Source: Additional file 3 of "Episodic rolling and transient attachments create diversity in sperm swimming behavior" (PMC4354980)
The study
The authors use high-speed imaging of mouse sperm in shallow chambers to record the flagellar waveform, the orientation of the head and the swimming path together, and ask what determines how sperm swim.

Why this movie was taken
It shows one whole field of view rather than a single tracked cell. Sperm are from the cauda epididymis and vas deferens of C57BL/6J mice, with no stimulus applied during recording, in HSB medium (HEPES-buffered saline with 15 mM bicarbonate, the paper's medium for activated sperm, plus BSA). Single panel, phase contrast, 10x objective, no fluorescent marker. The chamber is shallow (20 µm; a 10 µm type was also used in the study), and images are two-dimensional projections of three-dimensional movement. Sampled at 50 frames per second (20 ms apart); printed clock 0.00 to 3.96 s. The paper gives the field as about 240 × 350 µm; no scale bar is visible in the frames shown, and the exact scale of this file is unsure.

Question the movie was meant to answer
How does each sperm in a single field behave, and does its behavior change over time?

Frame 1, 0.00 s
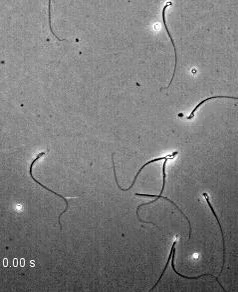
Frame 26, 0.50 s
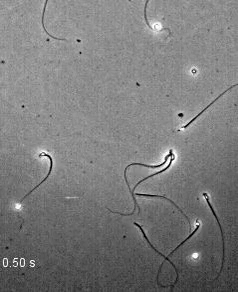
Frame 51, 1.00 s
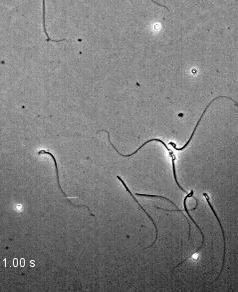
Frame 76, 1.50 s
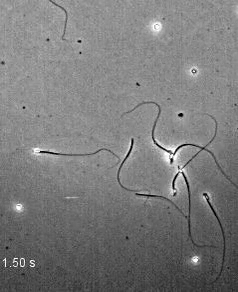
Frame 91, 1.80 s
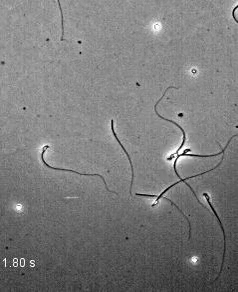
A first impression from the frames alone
Turning reverses at two successive rolls, and the roll-like episodes are about 1.2 s apart. Seen: the body first swings from trailing slightly right to lower-left (0.00 to about 0.3 s). After the bright, straight moment near 0.30 s, it swings the other way until it points right (1.50 s). After the next bright, straight moment it swings back until it hangs straight down (2.6-2.7 s). The notes counted one reversal; the sheets suggest two, each beginning at a bright-head, straight-flagellum episode. The three episodes (about 0.30, 1.50 and 2.62-2.74 s) are separated by about 1.2 s each. Established: a flat, asymmetric beat pressed on glass turns the cell in a sense set by which cheek faces down. Inference: the tethered cell may act as a two-state rotor that flips at a fairly regular dwell. The dwell could be set by twist stored in the tether, by the angle swept, or by a slow internal rhythm. Two intervals cannot prove regularity, and the early reversal rests on only about 0.3 s of turning.

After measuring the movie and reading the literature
Anchored sperm reverses its spin when it rolls
One mouse sperm held by its head to the glass turned one way, then the other, then back, and the original authors had already plotted these flips for this very cell; what triggers a flip is untested, and the regular timing seen in two intervals is not matched by the one other anchored sperm examined.

Three tests the wider claim needs are missing or came out negative. The head's hook is too poorly resolved to score which cheek faces down, so the half roll itself is not shown. I looked for a slip of the tether at each flip and saw none above the scatter. A distribution of dwell times needs many cells, and there are two.

What is seen: one sperm held by its head swings clockwise by about 39 degrees (frames 1-17), counterclockwise by about 112 (18-76), then clockwise by about 71 (76-131). Two turning points are needed, and the brief first swing survives resampling. At frames 17, 76 and 132-138 the head looks bright and end-on. Mean brightness peaks there, but saturated-pixel counts do not single these frames out, and many brightenings bring no reversal. The third episode is the release from the glass, so there are two reversals, not three.

This is in the source paper. Cell 'f' of Figure 5F is plotted in Figure 5A-E as left cheek, right cheek, left cheek while attached, then freed and rolling often. Its rule, left cheek clockwise and right cheek counterclockwise, fits the turning measured.

The timing needs correcting. Nine beats match Figure 5C at 33.3 ms per frame, not the printed 20 ms; two other events and the 6.6 s recording agree. The spacing is then about 2.0 s rather than 1.2 s.

The regular-rotor idea is not supported. The two intervals are equal (59 frames), but the second ends in detachment and is blurred by several frames. The other tethered sperm turned about 382 degrees over at least 22 beats, then 234 degrees back over 20. A rhythm or stiffness particular to each cell is untested.

A late check corrected me and raised a different trigger. At 4 of 4 reversals in the two cells the tail overlapped an object: a bead, a passing headless sperm, debris and a particle. At least three other overlaps brought no reversal, and the bead moved only after the first flip. Overlap in a flat image is not proof of touch, and the pattern was noticed afterwards. The trigger is therefore open.

The nearest later papers I opened deal with free rolling or smooth rotation of tethered human sperm; my searches found no dwell statistics for tethered sperm. Verdict: correctly seen, already plotted for this cell; regularity unsupported.

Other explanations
1) Tail contact triggers the roll (about 20%). For: tail overlaps bead, headless sperm, debris or particle at 4 of 4 reversals. Against: at least 3 overlaps in Additional file 2 (frames 1-9, 105-121, 325-345) gave no reversal; bead overlap here began 6-8 frames before flip 1 and the bead moved only afterwards; overlap in 2D is not proof of touch; spotted after the fact. The paper itself could not exclude surface irregularities.
2) Regular dwell clock (about 5%). For: 59 and 59 frames, about 9 beats each. Against: second interval ends in release; other cell 20 beats between reversals and at least 22 before the first. A test of dwell distribution needs many cells and cannot be run.
3) Swept angle or tether twist (about 5%). Against: +112 and -71 deg here versus about -382 and +234; tether stiffness unmeasured, so not excluded.
4) Asymmetry reverses without a roll (about 5%). For: brightness is not unique to flips and cheek was not scored blind. Against: end-on images and the paper's cheek labels.
5) Drift or splicing (<1%): even frame differences, no jump.

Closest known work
Nearest: PMC4354980 (source, opened): same cell, same segments, same rule. Left over as new: only untested timing and contact remarks.
PMC6023239 (opened, passages): restates LCh CW, RCh CCW; proposes elastic chiral memory for alternating rolls of free sperm, not tethered dwell.
PMC5680276 (opened, passages): tethered human sperm rotate at smoothly varying speed set by the second harmonic, tether preventing rolling; no roll-linked reversal in the passages read.
PMC8159377, PMC10729817, PMC8387022 (search abstracts only, not opened): tethered mouse energetics; human head rotation; rolling with asymmetric beat in bull sperm.

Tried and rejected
Correction to my first draft: I wrote that no other cell reaches this one at frames 74-78; that used a crop that cut off the tip, and a check shows the tail tip meeting the headless sperm. Single reversal: rejected by the two-knot fit. Common count of about 9 beats: rejected by 20 and at least 22 beats. Common swept angle: 2-5 fold different. Head brightness alone as roll marker: fails. Tether slip at flips: not detected. Inner-ring angle in Additional file 2 was noisy, outer ring used. Unresolved: Fig. 4H,I beat period about 0.3 s versus 0.12 s by Additional file 2's clock, so that cell is compared in beats and angles.

